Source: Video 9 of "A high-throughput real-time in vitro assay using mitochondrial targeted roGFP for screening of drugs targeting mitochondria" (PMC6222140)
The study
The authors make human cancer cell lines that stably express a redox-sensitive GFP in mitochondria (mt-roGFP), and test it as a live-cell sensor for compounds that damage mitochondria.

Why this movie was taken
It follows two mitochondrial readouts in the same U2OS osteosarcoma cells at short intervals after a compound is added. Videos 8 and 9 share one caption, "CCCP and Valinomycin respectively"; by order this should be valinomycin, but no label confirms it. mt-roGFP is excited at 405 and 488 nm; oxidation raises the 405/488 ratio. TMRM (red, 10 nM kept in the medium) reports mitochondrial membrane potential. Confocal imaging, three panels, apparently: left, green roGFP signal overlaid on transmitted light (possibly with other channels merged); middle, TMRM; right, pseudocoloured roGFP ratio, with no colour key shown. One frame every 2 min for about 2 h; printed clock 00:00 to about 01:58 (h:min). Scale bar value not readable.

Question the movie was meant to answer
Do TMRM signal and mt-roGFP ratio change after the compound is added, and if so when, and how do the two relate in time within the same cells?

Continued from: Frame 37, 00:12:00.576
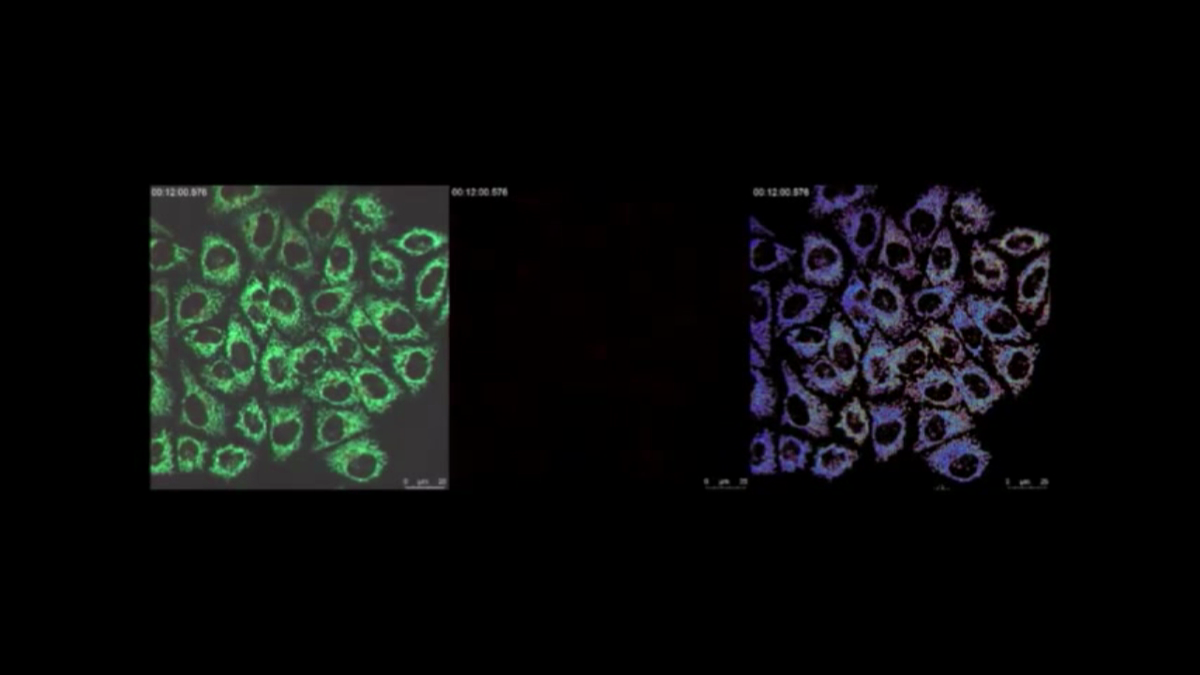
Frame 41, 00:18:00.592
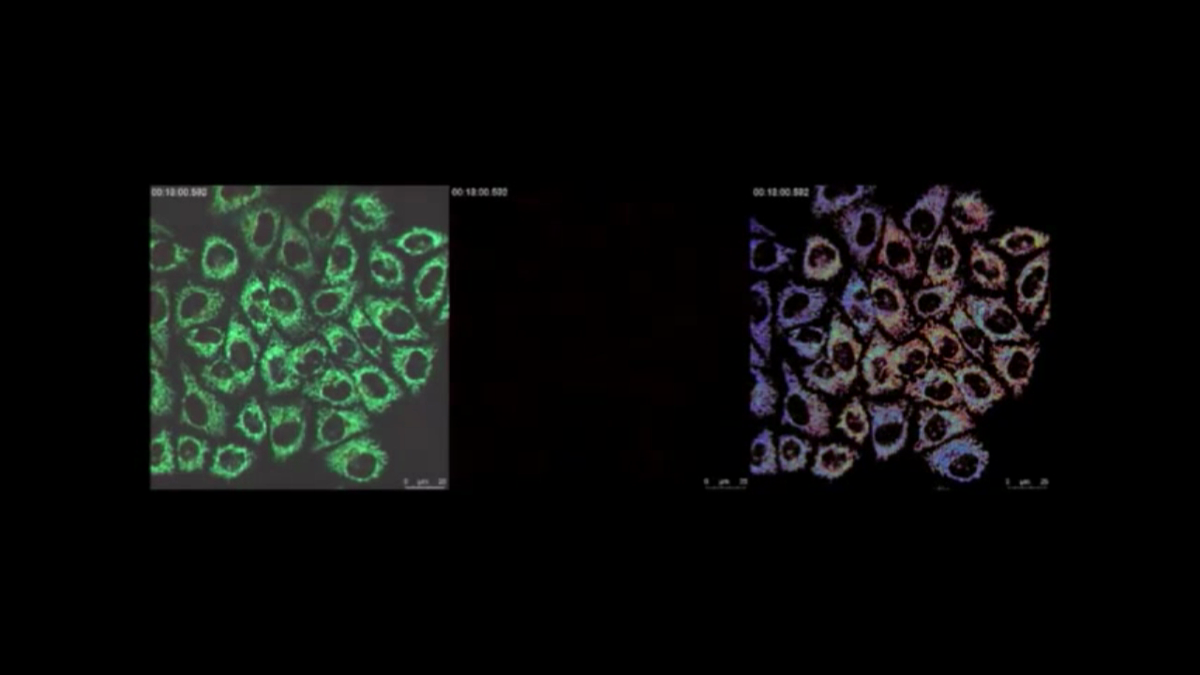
The mitochondria keep moving their matrix redox state in the same direction, probably toward oxidation, while TMRM stays at background with no visible recovery of voltage. Most cells in the middle and toward the open edge now have a strongly altered mt-roGFP ratio. One that had shifted only modestly at twelve minutes has changed across almost its whole network, so the pattern is not just the starting difference I cautioned about.

The build-up over many minutes, after mitochondria released their dye within about four, suggests that disulfide formation is slowly outpacing reduction by NADPH-dependent enzymes. Touching neighbours still differ sharply: a cell with a divided or double nuclear profile has changed much less than the one beside it. Since both lost TMRM, antioxidant reserve or peroxide production probably sets the pace.

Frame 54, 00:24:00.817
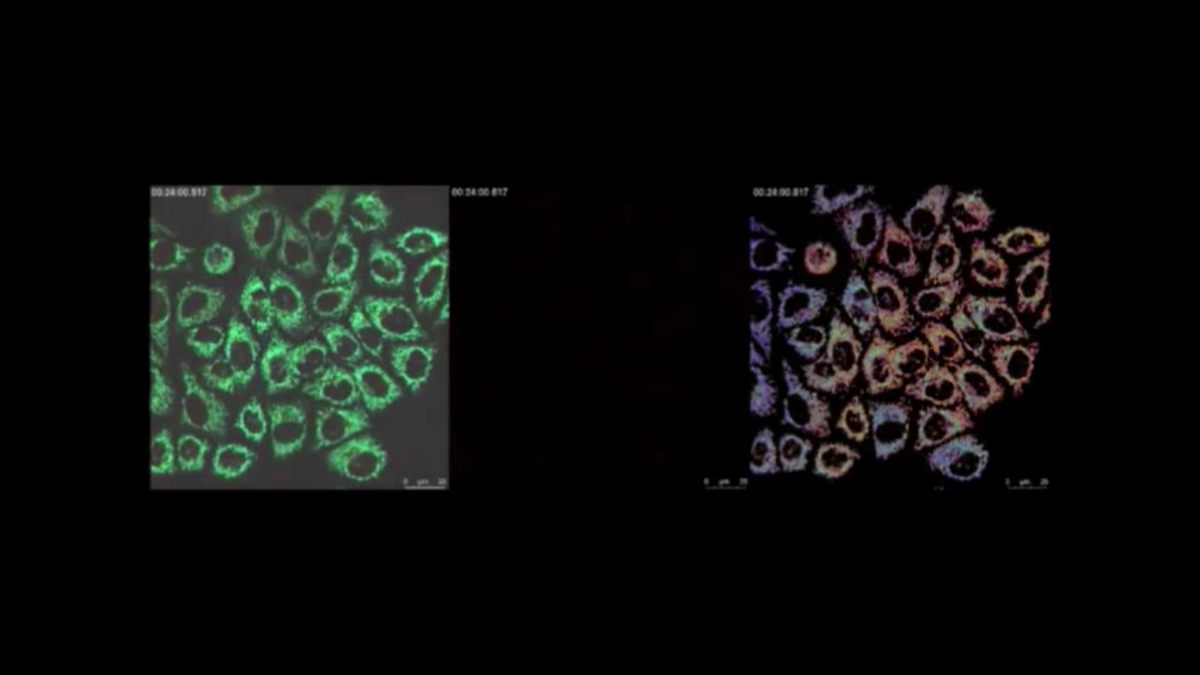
One cell on the slow-responding side of the group rounds up and contracts within these six minutes, as its matrix redox state moves further from baseline. Its spread mitochondrial ring draws into a small disc, mt-roGFP now overlies much of the former dark nuclear area, and the ratio is strongly altered throughout. Severe energy failure or K⁺ loss may have caused it to shrink and detach, an early step toward death. Entry into mitosis would also round a cell, and without a DNA marker I cannot exclude it. Since sensor signal remains, the cell has not obviously burst.

Elsewhere, the ratio shift deepens and evens out across the middle of the group, probably as disulfides keep accumulating. The cell with the divided nuclear profile has begun to follow but still lags, so its resistance was largely a delay; cells at the far side remain least altered. TMRM shows no recovery, and most neighbours stay spread, so depolarisation and oxidation do not immediately make cells round up.

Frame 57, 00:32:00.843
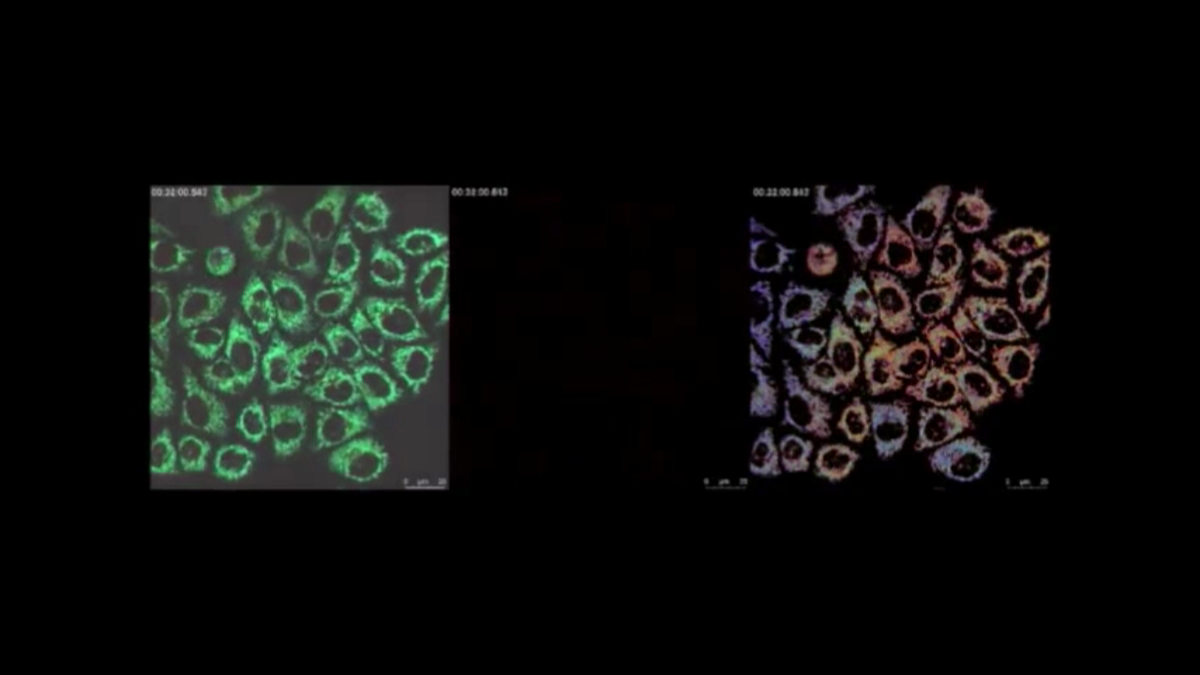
The matrix redox shift slows markedly over these eight minutes, so many cells seem to be settling near a new balance. Most hold nearly the same mt-roGFP ratio, with small local changes in the middle of the group. The cell with the divided nuclear profile is an exception: it keeps moving in the presumed oxidising direction and closes much of the gap to the spread cell below it, though it still trails its most altered neighbour. Disulfide formation is probably now close to matched by NADPH-dependent reduction. Sensor saturation alone would not explain this, because the least altered cells also stop short of their neighbours' ratio, although uneven illumination could contribute to the difference across the group. TMRM remains at background, so this slowing comes without visible recovery of voltage.

The rounded cell stays compact, smooth and strongly altered in ratio, without clear blebbing or loss of sensor. I called this a possible early step toward death; its stability weakens that reading slightly and leaves mitotic rounding open. The other cells remain spread, with no network swelling or fragmentation resolvable here, so they tolerate the lost potential and altered redox state so far.

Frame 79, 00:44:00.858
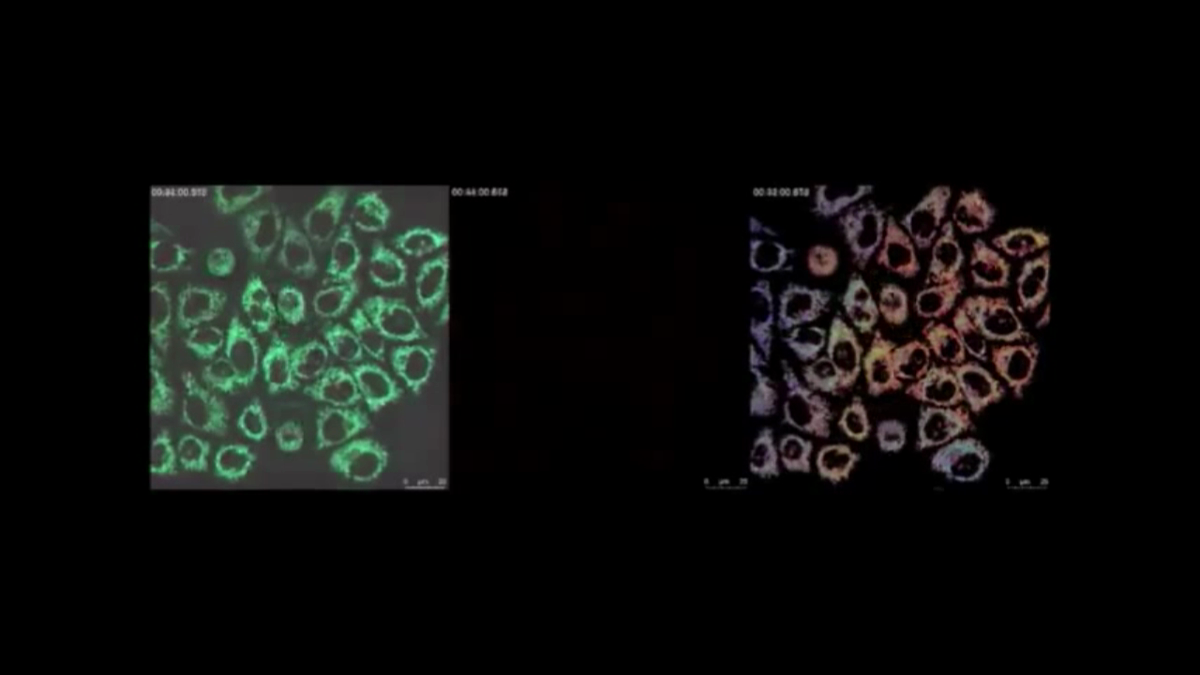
Two more cells round up in this interval, while matrix redox holds near its plateau and TMRM stays at background. The first, near the lower edge of the group, had one of the least altered mt-roGFP ratios; its ratio moves only modestly as it contracts. The second, beside the cell with the divided nuclear profile, was already strongly altered and scarcely changes in ratio. Strong matrix oxidation is therefore neither required for rounding nor an immediate trigger of it.

A shared cause such as ATP shortage or K⁺ loss with water could shrink cells, each failing at its own threshold. Three roundings among a few dozen cells within 44 minutes seem frequent for mitosis, but not impossibly so. The lower cell keeps a dark bar at its centre, which could be a compressed nucleus or aligned chromosomes, so this swings me back only slightly toward injury. All three rounded cells retain mt-roGFP without obvious bursting, and most neighbours stay spread.

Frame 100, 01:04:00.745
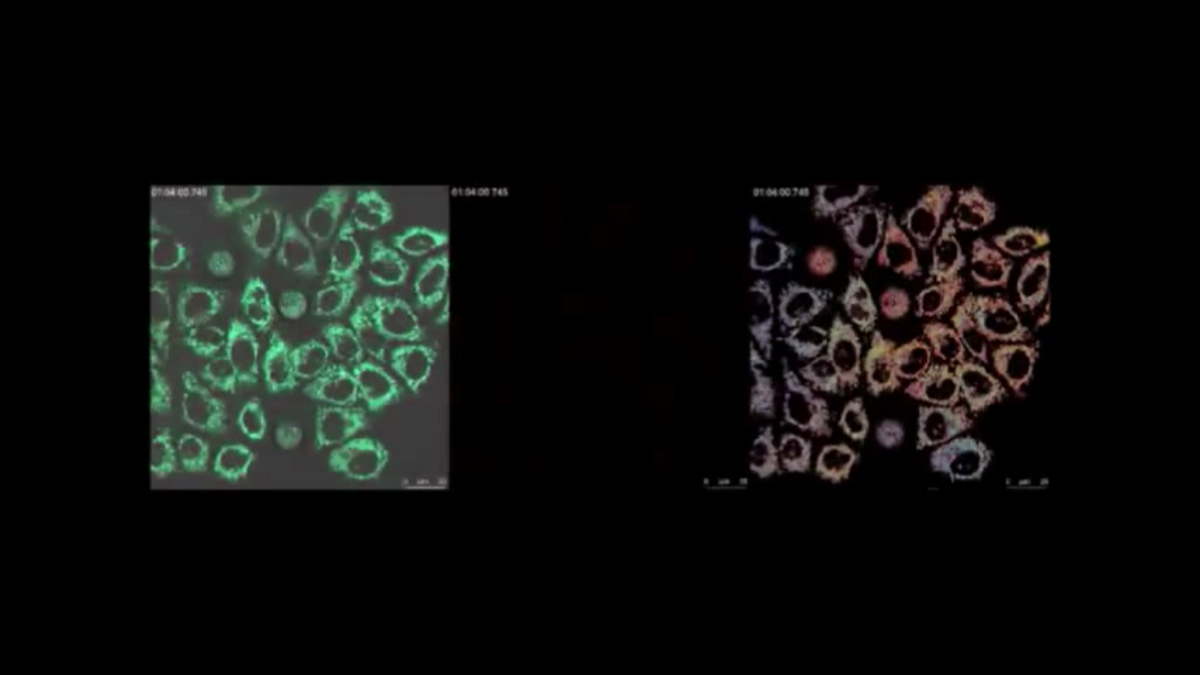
The second rounded cell finishes contracting early in this interval, by 52 minutes, its remaining oval outline and dark nuclear area giving way to a smooth disc filled with mt-roGFP. No further cell rounds up, so this looks like a few vulnerable cells rather than a spreading collapse. None of the three has divided, although the first has been round for about 40 minutes, and the lower cell's dark bar is no longer distinct. This favours energy or volume failure over mitosis, though ATP shortage could also stall a dividing cell.

Matrix redox drifts only slightly: two rounded cells and several far-side cells edge further in the presumed oxidising direction, while many others hold and a few in the middle ease back a little, perhaps because reduction now keeps pace. TMRM shows no recovery, so any easing does not need restored voltage.

Mitochondria in the spread cells still ring the nuclei and show no clear fragmentation. Depolarisation can fragment mitochondria in other cells, where OMA1 cleaves OPA1 and blocks inner-membrane fusion, but the image sharpens with video compression here, so neither a finer change in their shape nor the small ratio changes can be trusted.

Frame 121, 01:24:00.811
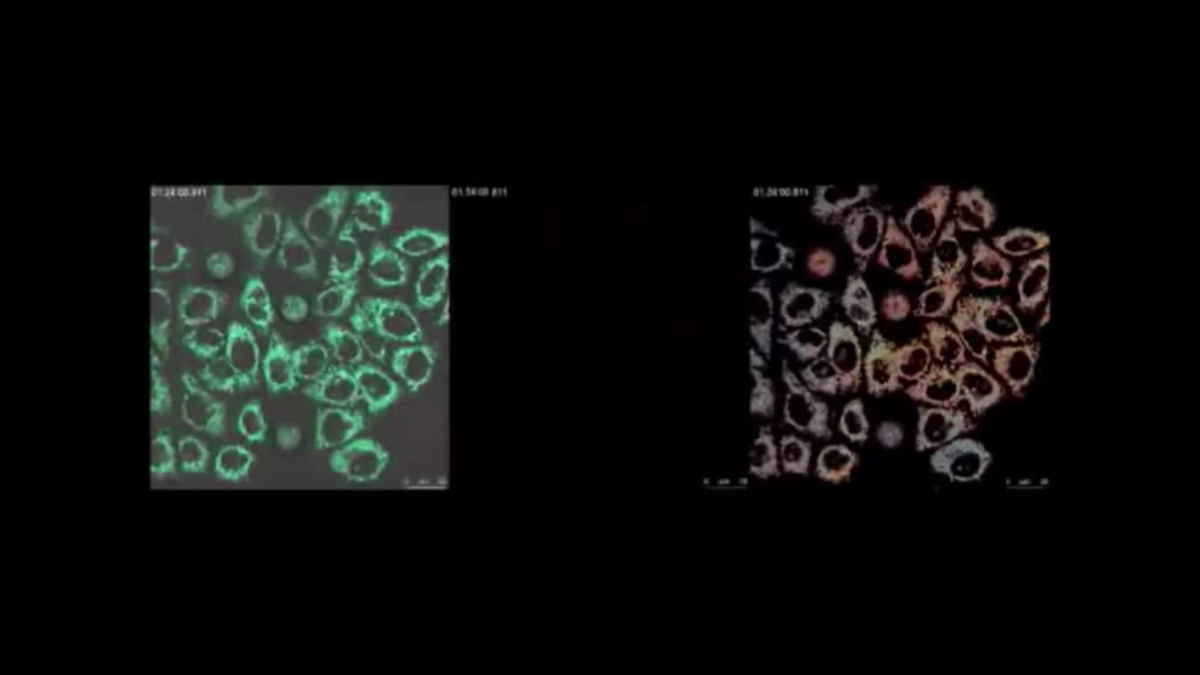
The spread cells hold a new steady state: without visible TMRM recovery, they keep their shape, attachment and mt-roGFP network, and no further cell rounds up. Glycolysis probably supplies enough ATP for this, since many cultured cancer cells survive without oxidative phosphorylation when glucose is available.

Matrix redox has moved little for nearly an hour. The middle cells remain strongly altered, though a few ease slightly, while the far-side cells do not ease and if anything edge on in the presumed oxidising direction. Changes this small appear mainly as the compressed image refreshes, so I would not call them recovery or continued oxidation. The rounded cells hold their ratios, so the further oxidation I suggested for two of them has not continued.

The three rounded cells neither divide, respread nor bleb, and they retain sensor. The first has stayed round for about an hour, which still fits unusually slow or stalled mitosis as well as injury. Mitochondria in the spread cells still form rings around the nuclei without clear fragmentation.

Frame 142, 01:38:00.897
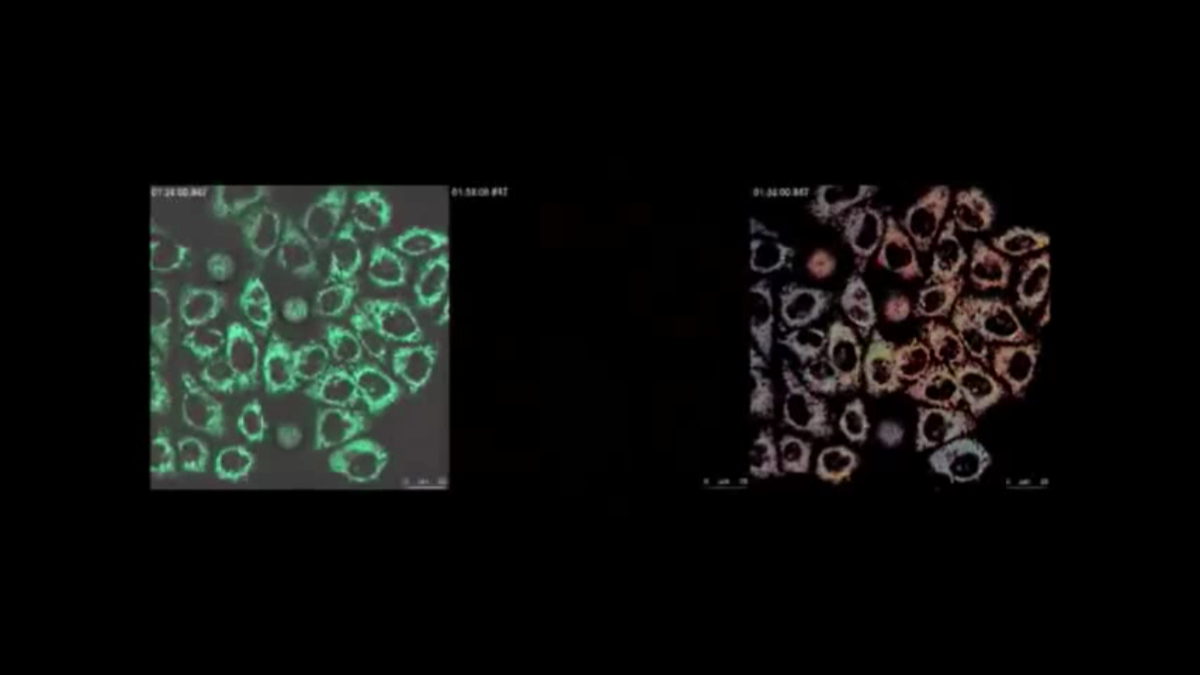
The cells stay in their depolarised steady state, with no clear change in matrix redox or shape over these 14 minutes. TMRM remains at background although the dye is kept in the medium, so mitochondria that regained substantial voltage should have reloaded it. The compound is therefore probably still acting, though a small recovery could be missed with so faint a starting signal.

The mt-roGFP ratio differences between cells also persist, but the cell with the divided nuclear profile is no longer the outlier it was. It now sits close to the spread cell below it and to far-side cells, and clearly below only its rounded neighbour. Its early resistance was therefore largely a delay, followed by settling at a somewhat lower level, perhaps through stronger thiol reduction or lower peroxide production. Uneven illumination is unlikely to explain the contrast with the touching rounded cell.

The three rounded cells neither divide, respread nor visibly burst. The first has now been round for over 70 minutes, which further disfavours ordinary mitosis but not a stalled one.

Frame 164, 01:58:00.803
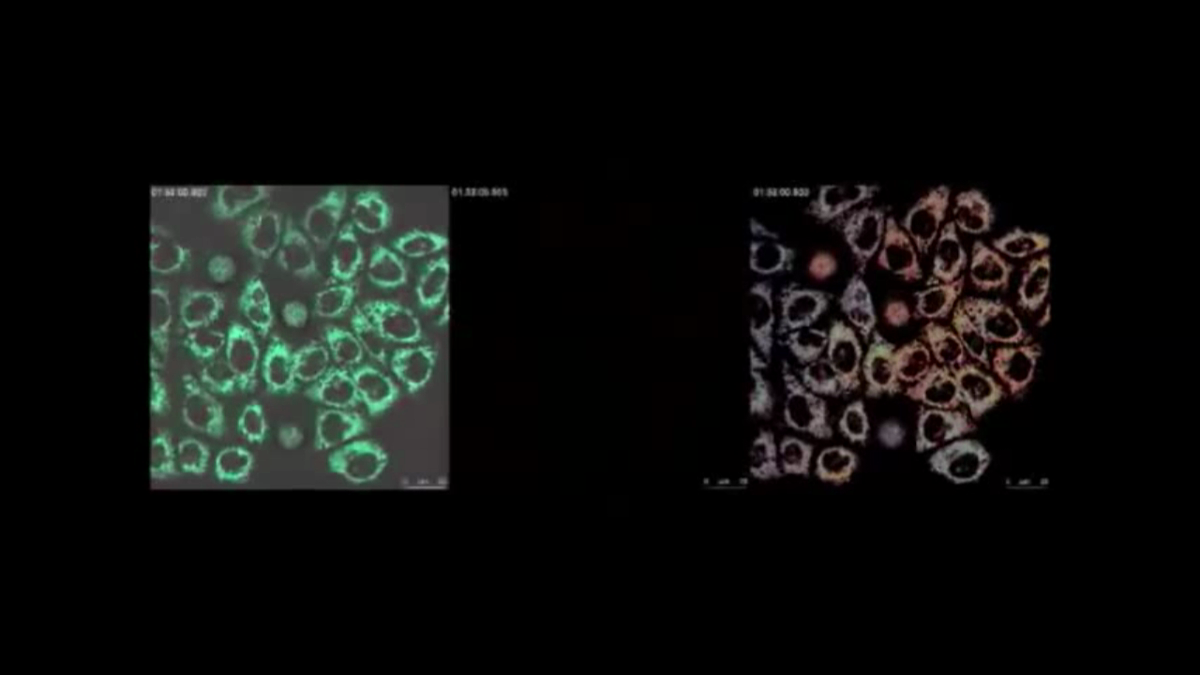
The cells finish in the same depolarised steady state: TMRM stays at background, and neither matrix redox nor mitochondrial layout changes clearly over these 20 minutes. The cell with the divided nuclear profile eases back slightly and ends less altered in mt-roGFP ratio than its neighbours, most clearly the rounded one beside it. Cells probably balance thiol oxidation and reduction at somewhat different set points.

The three rounded cells still hold sensor without dividing, respreading or visibly bursting. The first has been round for over 90 minutes, so injury or stalled mitosis fits better than normal division.

The order in these cells is therefore mitochondrial dye release by four minutes, dye loss from the cells from four to twelve, a redox shift that is at most slight at six and clear by twelve, and a near-plateau from about half an hour. Depolarisation precedes the clear shift but does not fix its size, since cells that all lost TMRM settled at different ratios. The sequence alone does not prove cause: the compound could act on both separately. Light alone is less likely, because two U2OS cell regions sampled in the authors' camptothecin movie keep their ratio nearly unchanged during two hours of imaging with TMRM, but light settings may differ.

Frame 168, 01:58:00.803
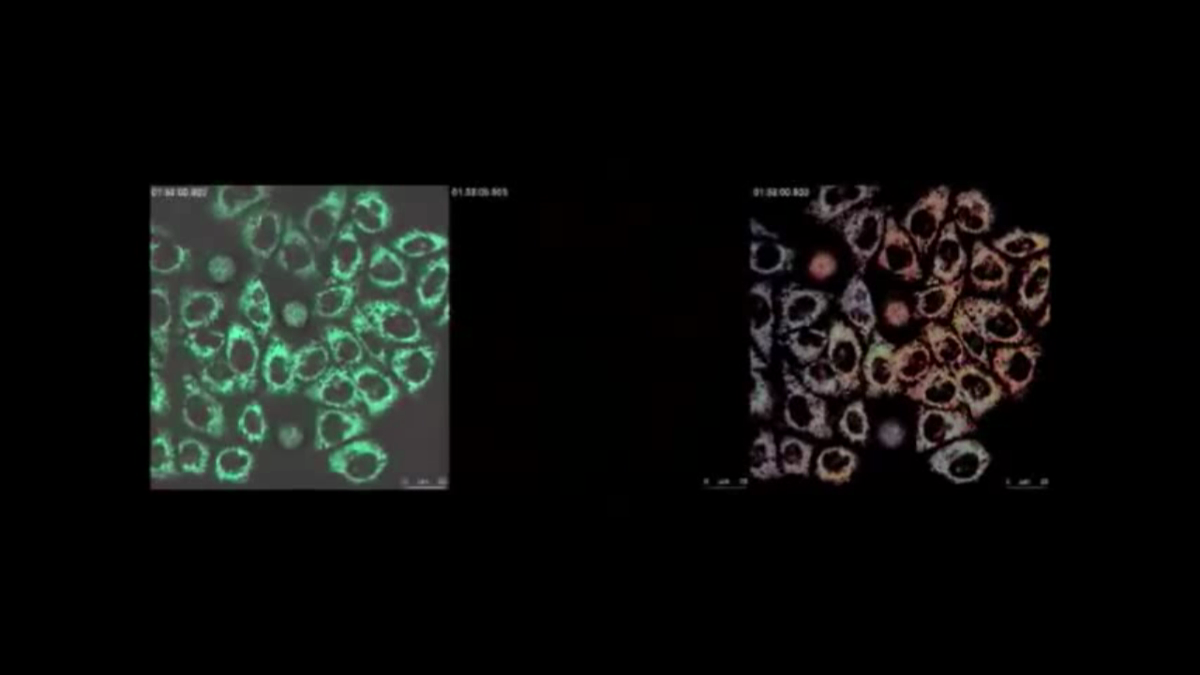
The mitochondria make no further move: the clock still reads 01:58, so this is the last time point held on screen, and it adds no evidence about recovery or later cell death.

The held view does show that single cells keep local differences in matrix redox. In one cell in the middle of the group, mitochondria capping one side of the nucleus hold a different mt-roGFP ratio from the rest of its network. If real, such a patch suggests matrices that are not exchanging contents freely, as expected if loss of potential has limited inner-membrane fusion, though out-of-focus light in the thicker cap could mimic it.

One qualification on the set points I proposed: the ratio also grades across the whole group, on average from least altered at the far side to most altered near the open edge. The grade has exceptions, since a large spread cell at the open edge is among the least altered and the first rounded cell, toward the far side, is strongly altered. Uneven illumination or sensor background may therefore explain part of the pattern, but not these cells or the sharpest contrasts between neighbours.

